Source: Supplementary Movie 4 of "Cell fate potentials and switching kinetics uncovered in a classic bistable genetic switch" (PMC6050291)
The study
The authors put the lambda switch, in which the transcription factors CI and Cro repress each other, into the E. coli chromosome and follow production of both proteins in single live cells.

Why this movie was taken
It is a real-time record of strain XF224, which has a weakened Cro promoter and a temperature-sensitive CI (CI857), growing on an agarose gel pad at 36.5 °C. Yellow is Venus fluorescence, overlaid on a gray transmitted-light image of the cells. Each CI is made with a Tsr-Venus reporter that goes to cell poles; each Cro is made with a LacI-Venus reporter that goes to mid or quarter cell positions. The reporters are cut off as they are made. Venus is photobleached after each image, so spots report molecules newly made in the last 5 min. One frame every 5 min, 0 to 365 min; scale bar 3 µm. The description mentions two colonies; the frames seen show one field, so the layout is unsure.

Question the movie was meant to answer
When and where in the cells do new reporter spots appear as the colony grows, and how does this vary over time and between cells?

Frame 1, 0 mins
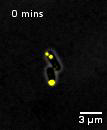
These two E. coli cells carry the lambda switch in the chromosome, and both are making a reporter that gathers near one cell end, which most simply reads as CI expression. CI and Cro compete for the same operators: CI represses the Cro promoter and, in lambda generally, activates its own, whereas Cro represses CI production, so each state tends to sustain itself. Here the Cro promoter is weakened, and CI857 is partly destabilised at 36.5 °C, so neither repressor should hold the switch firmly; the movie asks how often cells make each protein and whether descendants keep the same state.

One cell has a single intense focus at its outer pole, as expected for Tsr-Venus joining chemoreceptor clusters, so it has probably made many CI molecules. Its neighbour has two smaller foci, one at the pole tip and one slightly inward. The first fits CI; the inner one could be Tsr-Venus beside the pole or LacI-Venus at a quarter position, reporting Cro, and I can't separate them. Neither cell has a clear mid-cell focus. The cells touch near their unlabelled ends, so they are probably recent sisters. If no bleaching preceded this image, the foci may include reporter accumulated over more than 5 min.

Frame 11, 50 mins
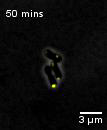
The upper cell has divided, completing separation at about 15–25 min, while its neighbour has elongated without dividing, and reporter output has fallen in the brightest sites. The undivided cell still labels the same pole throughout, so CI has probably been made repeatedly, but its focus is smaller. Partial loss of CI857 activity at 36.5 °C would weaken CI's activation of its own promoter, although bleaching of reporter accumulated before the movie could also explain that steady drop.

The ambiguous inner focus now looks more like LacI-Venus, hence Cro: it moved away from the pole as the mother elongated and was inherited by the outer daughter well away from her old pole. It dims sharply at 15–20 min, recovers by 25 min, stays bright to about 40 min and is almost gone by 50 min. Leftover reporter cannot recover like that, so Cro was probably made afresh. That daughter's polar focus also fades, flares at 25 min and is gone by 35 min, so her CI output probably stopped while Cro continued. Her sister shows only a weak, intermittent polar focus, absent at 35 min, suggesting sporadic CI production. Sisters can therefore differ soon after division, but no stable switch is established yet.

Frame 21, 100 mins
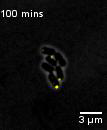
All three cells have now divided, giving six, while the brightest reporter signal stays with the old poles. The upper pair's daughters took roughly 75 min from their own birth to divide, so the switch has passed through about one cell cycle.

The brightest cell's polar focus went to one daughter, and her sister is dark. This need not mean the sisters differ in CI output, because the reporter itself favours old poles: in E. coli making Tsr-Venus at a low level, newly made Tsr appears first at or near the old pole, and the new pole fills later (PMC5957405). A single labelled pole is therefore compatible with continued CI production in this cell, and a daughter that inherits a younger pole may look darker than she is.

The middle cell's polar focus, previously intermittent, persisted through division. A weak focus appears by 100 min at the opposite end of her other daughter, but it lies over the bright gap between touching cells, so a fresh CI burst there is only possible. Faint interior foci came and went in the uppermost and brightest cells, possibly brief Cro production. No lineage shows a clear CI-to-Cro switch.

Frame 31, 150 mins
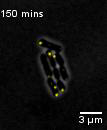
CI production has risen again in several lineages, and one cell now probably makes Cro too. At 105 min nearly every labelled pole brightens in the same image, including the originally brightest one, so part of that step may be a shared change in growth or imaging. Individual courses then separate: the uppermost cell goes from a barely visible polar focus at 100 min to a strong one by 110 min, peaks near 115 min, then fluctuates but stays lit, while the middle cell's polar focus becomes strong only at 125 min. The lower right cell's pole also brightens. Leftover unbleached reporter cannot explain such rises. Pulses like these would suit a partly active CI857 whose self-activation is noisy.

In the cell with the originally brightest pole, polar output dips at 130–135 min and recovers by 140 min, while an interior focus appears faintly at 130 min and is clear by 150 min. This is the best sign yet of LacI-Venus, hence Cro, but the polar focus is strong again alongside it, so it looks like overlapping expression rather than a completed switch.

Two cells divide, giving eight; the lower right cell's focus stays with the outer daughter. The left cell elongates almost dark.

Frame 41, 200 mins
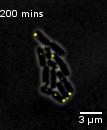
Cro is now being made through a division: LacI-Venus in the lineage with the originally brightest pole resolves from one interior focus into two by 165 min, and as the cell constricts after about 185 min each daughter receives one. That splitting is expected if LacI-Venus marks replicated, segregating chromosomal sites, and it strengthens the Cro reading. Yet the outer daughter keeps a strong polar focus, so CI and Cro expression still overlap within the reporters' time resolution. Weak Cro promoter activity and partly active CI857 could let neither repressor shut the other off.

The right-hand cell above the lower right pole, almost dark at 150 min, gains an interior focus at 155 min and a polar one that is weak at 160 min and strong by 170 min, so it probably starts making both. Conversely, the upper middle cell's outer polar focus is bright at 175 min and gone by 185 min, with only a weak return at 200 min, suggesting its CI production paused and bleaching is effective there. A separate focus at the inner pole of its right-hand neighbour, first seen at 160 min, persists.

About twelve cells are present or separating. The left lineage stays nearly dark through division. The uppermost old pole pulses, weak at 155–165 min, flaring at 170 min, weak again by 180 min and bright at 195–200 min.

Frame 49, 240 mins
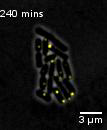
CI production has fallen below detection in the uppermost lineage while Cro production starts or persists lower in the colony. The uppermost old pole, bright at 200 min, fades by 215 min and stays dark to 240 min. No interior focus replaces it, so CI output has stopped or become very low without detectable Cro; loss of self-activation by partly active CI857 could explain this.

The formerly almost dark left lineage gives the cleaner Cro signature: its lower cell shows two weak interior foci by 220 min, one in each half, as it constricts, and no strong polar focus. The lower left cell's inherited interior focus, faint at 200–205 min, strengthens from 215 min, so its Cro production probably persists. Its sister still carries both an interior and a polar focus, so these sisters now differ in CI.

At 235 min almost every focus in the colony dims together, then most recover at 240 min. The bright inner-pole focus among the upper middle cells, present since about 160 min, follows this pattern, as do several lower poles. So general a dip over a single image is more likely a loss of detection, such as fluorescence focus, than a simultaneous pause of both genes, so it says little about either promoter.

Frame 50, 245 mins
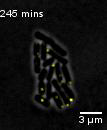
CI and Cro output is fluctuating from one 5-min window to the next without any lineage clearly switching state. The lower left cell keeps a bright interior focus, consistent with continuing Cro production, whereas both the interior and polar foci of its sister dim sharply. Mutual repression would more readily make one reporter fall as the other rises, so this joint drop suggests a shared cause, such as a pause in expression or a change in that cell's focal position.

In the constricting cell of the left lineage, the interior focus of the lower half brightens while the upper half shows none, so Cro production may be diverging before separation is clear. The lower right cell's polar CI focus stays strong, its neighbour's polar focus rises, and the bright focus among the upper middle cells weakens again. These opposite changes argue against uniform defocus. Low-number expression bursts probably contribute, but one interval cannot show lasting change. The uppermost cell remains dark.

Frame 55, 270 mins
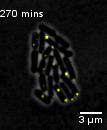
Reporter output keeps pulsing within lineages rather than settling into one state. The lower cell whose interior and polar foci dimmed together at 245 min regains the interior focus by 250 min and the polar one by 255 min, and by 270 min both are bright. Its dip was therefore a brief gap, and that cell probably still makes both Cro and CI.

A new probable Cro lineage stands out in the upper left cell, which shows an interior focus in every image from 250 to 270 min and no strong polar focus. In the left lineage, the interior focus of the lower cell alternates between bright and faint across successive images, as expected if the weakened Cro promoter fires in small bursts, though focus drift could add to this. The lower left cell's interior focus is steadier, dimming only at 270 min.

CI expression probably turns on at the junction between the long central cell and the lower right cell: a polar focus builds from weak at 260 min to strong at 270 min, but I cannot say which cell owns it. The upper middle pole also flares repeatedly. The uppermost cell divides into two dark daughters, so growth continues without detectable output from either gene.

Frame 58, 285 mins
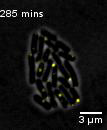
CI and Cro production is still coming in pulses, now with clearer cases of sustained Cro. In the left-central part of the colony, a short newly separated daughter keeps a mid-cell focus from 275 to 285 min without a strong polar one, so LacI-Venus, and hence Cro, is probably being made there while its sister stays dark. The upper left cell keeps its interior focus at 275 min and shows two at 280 min, as expected if LacI-Venus marks two chromosomal copies.

The lower right cell divides, and its polar CI focus stays with the outer daughter and brightens. The neighbouring focus I couldn't assign lies at the long central cell's lower pole, so that cell is probably making CI, though less than at 270 min. A weak pole of the elongated cell on the right edge brightens at 275–280 min and is dark at 285 min, a brief CI burst.

Most other foci fade together at 285 min, including both upper left interior foci, the upper middle pole and the two bottom poles. So many joint losses suggest that poorer detection contributes, and I would not call them separate shutdowns. A central pole brightens sharply in the same image, so CI is probably pulsing there against the general trend.

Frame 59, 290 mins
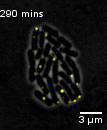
CI production probably rises in the upper left cell, where the outer pole goes from dark at 285 min to one of the colony's brighter foci. Many other foci also recover from the general dip at 285 min, so not all of this need be Tsr-Venus made in one 5-min window. The fainter interior focus in the same cell is a return of the one seen in most images since 250 min, so this cell probably makes some Cro alongside CI.

Cro looks steadier elsewhere. The short left-central daughter keeps her mid-cell LacI-Venus focus for a fourth image, the bottom cell's interior focus brightens, and the lower left cell's returns after its dip. That dip was therefore not a lasting shutdown.

CI is moving in both directions. The central pole dims strongly and the lower right daughter's polar focus slightly, while the adjacent bottom pole brightens and a weaker focus appears at the lower pole of the long right-hand cell. Better detection could explain many of the rises, but not these opposite changes. The switch still shows pulsing expression rather than commitment to one state.

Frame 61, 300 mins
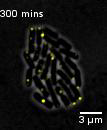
Reporter production now starts in the previously dark cells on the left edge, where the lower cell gains a focus inside its outer half at 300 min. Its position set in from the pole fits LacI-Venus at a quarter site, so probably a first Cro burst, though one image cannot exclude CI. This cell and the one above it bend apart at their junction as they complete separation.

The upper left cell keeps its polar focus, dimming after the initial flare, and its weak interior focus lasts through all three images, which strengthens the case for some Cro alongside CI. Beside it, a faint new polar focus appears and the existing focus at the upper junction intensifies, suggesting CI bursts there.

Cro output diverges lower down: the lower left cell's interior focus brightens sharply at 300 min while the bottom cell's fades steadily. The short left-central daughter's dips at 295 min and partly recovers. The long central cell's lower polar focus stays weak throughout, with only a slight rise at 295 min, so CI production there has probably run low since its peak at 270 min. Opposite changes among neighbouring cells make defocus a poor explanation for all of this.

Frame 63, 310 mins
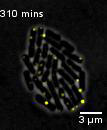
Cro production now looks sustained in two lower lineages, while CI output rises along the right edge. The lower left cell's interior focus stays among the brightest. The short left-central daughter gains a second interior focus by 305 min and keeps one in each half at 310 min, as expected if LacI-Venus marks separated chromosomal copies; her earlier fading was therefore a dip, not a shutdown. The bottom cell's interior focus recovers by 305 min, and it gains a faint second one in its other half while keeping a polar focus, so Cro and CI expression probably still overlap there.

Three neighbouring right-hand poles strengthen by 310 min, and a previously dark upper right cell builds a weak polar focus, suggesting CI bursts. The central pole dims meanwhile, so a colony-wide focus change is unlikely to explain this.

The lower left-edge cell's focus is gone by 305 min, so its probable Cro burst was isolated; the cell above it shows a weak polar focus, clearest at 305 min. Switch-like commitment is still absent.

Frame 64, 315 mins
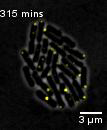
Cro production probably surges in one half of the bottom cell, whose interior focus goes from moderate to among the colony's brightest. The faint focus in its other half disappears and its polar focus nearly does. That resembles Cro rising as CI falls, but about twice as many foci fall as rise across the colony in this image, so poorer detection may account for some of the losses and one interval cannot establish repression or a switch. The bright focus also lies close to the apparent constriction, so Tsr-Venus at a forming pole remains possible.

The lower middle cell, just above the lower left cell, has a weak intermittent focus that now strengthens well inside its lower half, suggesting rising Cro output. The lower left cell stays bright, and the short left-central daughter keeps one focus in each half, supporting sustained Cro expression in both.

CI output falls at the two lowest right-hand poles that had just brightened, while the outer left-edge pole lights again and the upper right pole persists. Faint interior foci in two right-hand cells may be first Cro bursts, but they need to persist. Expression remains pulsatile and cell-specific.

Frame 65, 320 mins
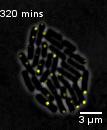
Cro production probably surges in the lower half of the short left-central daughter, where the focus goes from moderate to one of the brightest while its partner in the other half stays weak. This lineage has now kept interior foci for most of 45 min, so its Cro expression looks sustained but bursty. The bottom cell does the reverse: its bright focus collapses within 5 min and a weaker one appears in the other half, so the surge I compared to Cro winning was only a pulse.

The upper left cell's interior focus strengthens along with its polar one, supporting simultaneous Cro and CI output. New interior foci in the upper central cell and the upper left-edge cell may be first Cro bursts, while the faint candidates in the right-hand cells vanish.

CI output rebounds at three lower right poles as the upper right pole goes dark, and new foci near two central cell ends suggest further CI bursts. Far more foci rise than fall in this image, after the reverse at 315 min, so better detection probably contributes. The clear exceptions, such as the bottom cell, still point to pulsatile expression rather than commitment.

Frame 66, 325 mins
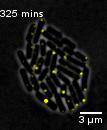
Cro production probably surges in the lower left cell, whose interior focus becomes the colony's brightest. This lineage has kept an interior focus through most of its record since 165 min, when two foci first separated in its mother, so it is among the best cases for sustained Cro, delivered in bursts of varying size. The bottom cell, from the sister lineage, has a similar history: its two halves now look nearly separate, and one half's interior focus rises sharply while the other's fades, so Cro output may diverge between the daughters.

The upper left cell loses most of its polar signal and some of its interior signal together, which looks more like a shared pause or local focus change than Cro displacing CI. The candidate first Cro bursts in the upper central and upper left-edge cells fade, so neither looks sustained. The short left-central daughter's bright focus weakens and now lies against a neighbour, leaving its owner uncertain.

CI output probably shifts too: a right-hand pole and a central junction brighten as the lower right poles dim. Such opposing changes again favour independent pulses.

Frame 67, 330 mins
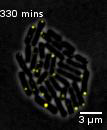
CI production rebounds in the upper left cell, where the outer pole goes from faint to bright while the interior focus falls below detection. The polar dip at 325 min was therefore only a brief gap. Most foci in the colony dim in this image, so the lost interior focus, present in most images since 250 min, may reflect poorer detection of weak spots, and it does not show that CI has repressed Cro. The polar rise runs against the trend and is the firmer change.

The lower left cell keeps the colony's strongest interior focus for a second image, so its Cro surge spans at least two 5-min windows. The lower left-edge cell regains a focus set in from its pole, suggesting another Cro burst after a long gap. In contrast, the bottom cell's bright interior focus dims and its partner's vanishes, so the divergence I suggested there did not last, although the general dimming contributes.

Beside the short left-central daughter, the merged signal resolves into two foci, one probably hers and the other a neighbour's.

Among the right-hand poles, two brighten while three dim or go dark, so some CI pulses are probably independent.

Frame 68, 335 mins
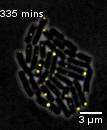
Reporter output recovers across most of the colony after the general dip at 330 min, so weak foci that reappear now need not be new bursts. In the upper left cell the interior focus returns, as it did after the earlier dim image at 285 min, which suggests Cro output there is fairly steady. Her pole does the opposite, bright at 330 min and weak now, so CI output has probably fallen. This fits Cro repressing CI, but an independent CI burst ending would look the same.

In the short left-central daughter, Cro output probably rises in both halves, each now holding a bright focus, as expected if LacI-Venus marks two segregated chromosomal copies. The lower left cell keeps its strong interior focus for a third image, slightly less intense although most others brighten, while the lower left-edge cell goes dark, making its second probable Cro burst as brief as its first.

Among the right-hand poles, two brighten while one fades sharply, again suggesting separate CI pulses. Faint interior foci appear in several previously dark cells, including two long right-hand ones; these could be small Cro bursts, but better detection might also reveal them.

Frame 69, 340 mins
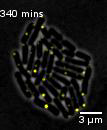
Cro output in the short left-central daughter probably becomes unequal again: the focus in her upper half falls from bright to faint while the lower one stays among the colony's brightest. If these mark two segregated chromosomal copies, each window may yield too few LacI-Venus molecules to label both equally, so this need not mean the halves differ in switch state.

Cro looks steadier elsewhere. The lower left cell holds its strong interior focus for a fourth image, and the lower middle cell's persists and brightens. The upper left cell keeps and strengthens its interior focus, seen in most images since 250 min, with little polar signal. Her CI output has now been low for two images, still too short to call a switch.

CI production probably restarts in the upper left-edge cell, whose outer pole lights up alongside a faint interior focus. The central pole and one right-hand pole dim while two lower right poles brighten, again favouring independent bursts. Of the faint interior foci in the two long right-hand cells, one strengthens slightly and the other nearly fades.

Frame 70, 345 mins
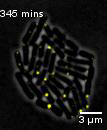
Cro output keeps its steady cases, while the candidate switch in the upper left cell fades. Its interior focus drops to barely visible and its pole stays nearly dark, so the apparent CI-to-Cro exchange ends with little of either reporter. This favours independent bursts over stable Cro repression of CI.

The lower left cell holds the colony's strongest interior focus for a fifth image, so Cro production there probably spans about 25 min. It lies near mid-cell, as LacI-Venus can. The lower middle cell's focus also persists. The short left-central daughter keeps only her lower focus, now dimmer. In the upper left-edge cell the polar focus weakens as the interior one strengthens slightly, perhaps more Cro and less CI.

CI production probably starts in a central cell, whose upper pole becomes bright while the adjacent cell's pole dims, again suggesting separate bursts. Several right-hand poles fade. The strengthened interior focus in one long right-hand cell now lies against its edge, making my suggested Cro burst there less secure.

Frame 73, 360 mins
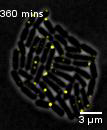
Cro production probably continues weakly in a long right-hand cell's lineage: after this cell separates, by 350 min, the inner daughter keeps a faint near-mid-cell focus for three images, whereas her sister has none inside. The short left-central daughter regains her second interior focus and the brighter one changes halves, supporting sustained Cro with few LacI-Venus molecules shared between two chromosomal sites. The lower middle cell's interior focus dips and recovers. The bottom lineage's focus brightens steadily to become one of the strongest, but it now lies near touching cell ends, so Cro is no longer the only reading there.

The lower left cell stays bright throughout, but its focus now lies where two halves bend apart. I was therefore too confident about Cro there: Tsr-Venus at a forming pole, hence CI, is also possible.

CI bursts move between neighbouring cells. The central pole fades, returns at 355 min and is dim by 360 min, while the adjacent cell's pole becomes bright. Two lower right poles peak at 355 min, then dim. The upper left cell has a bright flare only at 355 min; it lies where her two halves appear to be parting, so it could be a brief Cro burst or CI reporter at a forming pole. The switch still shows no firm commitment.

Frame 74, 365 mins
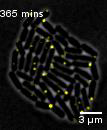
Cro production probably strengthens in the inner daughter of the long right-hand lineage: her near-mid-cell focus, faint for three images, is now clearly brighter, as expected if LacI-Venus output persists after division. The short left-central daughter keeps both interior foci, but the brighter one changes halves again, consistent with few LacI-Venus molecules shared between two chromosomal sites. The lower middle cell's interior focus dims without disappearing, and a faint new one near the lower end of the adjacent long cell may be a first Cro burst.

CI output probably rises at two right-edge poles, while a pole left of the colony's centre goes from bright to dark. These opposite changes argue against a uniform focus shift. The lower left focus stays brightest, still at the bend, so CI or Cro remains possible.

Over 365 min, some lineages keep producing for many images, others pulse or stay dark, and none clearly commits. That fits a switch with both repressive arms weakened.

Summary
The lambda switch pits CI against Cro, each limiting the other's production. Here both arms are weakened, by a weak Cro promoter and a partly destabilised CI857 at 36.5 °C, so neither state should hold firmly. Two cells grew into a colony of more than 40 in 365 min, a doubling time of roughly 80 min. Both founders began with strong polar foci, probably Tsr-Venus reporting CI, though some of that signal may predate the movie. An inner focus in one founder, probably LacI-Venus reporting Cro, dimmed and then recovered at 25 min before fading by 50 min. Polar output rose again in most labelled cells at 105 min, then pulsed separately. Interior foci, probably Cro, were clear by 150 min and divided between two daughters by 200 min, while a polar focus persisted in one of them. The uppermost lineage stopped labelling by 215–220 min. From 240 to 365 min, probable Cro recurred for an hour or more in the lower left, bottom, upper left and short left-central lineages, while polar CI pulsed in many cells. No lineage clearly committed to one state.

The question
The movie answers this partly. New reporter appears throughout growth, often in bursts of one or a few 5-min windows, at poles (probably CI) or inside cells (probably Cro). Cells differ strongly: some lineages label for an hour or more, some pulse, and others stay dark. Frames at 240, 300, 335 and 365 min show these behaviours side by side. Opposite changes in neighbouring cells within one image are the best evidence for independent bursts. Several one-image dips are shared by most foci, most clearly at 235 min and also at 285, 315 and 330 min, and probably include lost detection. The paper's single-reporter colonies, once established, show no dip as deep as that at 235 min. Such gaps should not be read as promoters switching off. The movie does not settle which protein every spot reports, because both reporters carry Venus, crowded poles touch, and forming poles resemble mid-cell sites. Switching rates need quantified lineages.

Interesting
The uppermost lineage goes dark by about 215 min, and its apparent descendants along the upper right edge stay mostly dark while dividing, including through images in which most other foci brighten. This could be an inherited state of low CI and low Cro, although tracking is imperfect and output may be below detection. I am moderately sure of the silence, less of its inheritance. Lineage tracking with separately coloured reporters and single-molecule RNA FISH would test it.

Polar label often marks only one pole, and early on it stays with the old pole; the paper's CI-only colony does the same. Work on Tsr-Venus made at a low level found that new molecules appear first at or near the old pole (PMC5957405). Pole age probably therefore influences apparent CI inheritance, and daughters with younger poles may look too dark. Adding a constitutive Tsr reporter in a second colour would allow CI output to be corrected for pole age.

Interior foci in the short left-central daughter exchange brightness between halves around 340–365 min. A few LacI-Venus molecules may be unevenly shared between two chromosomal sites. This is tentative; marking those sites with another fluorophore and counting molecules would distinguish it from focus drift.

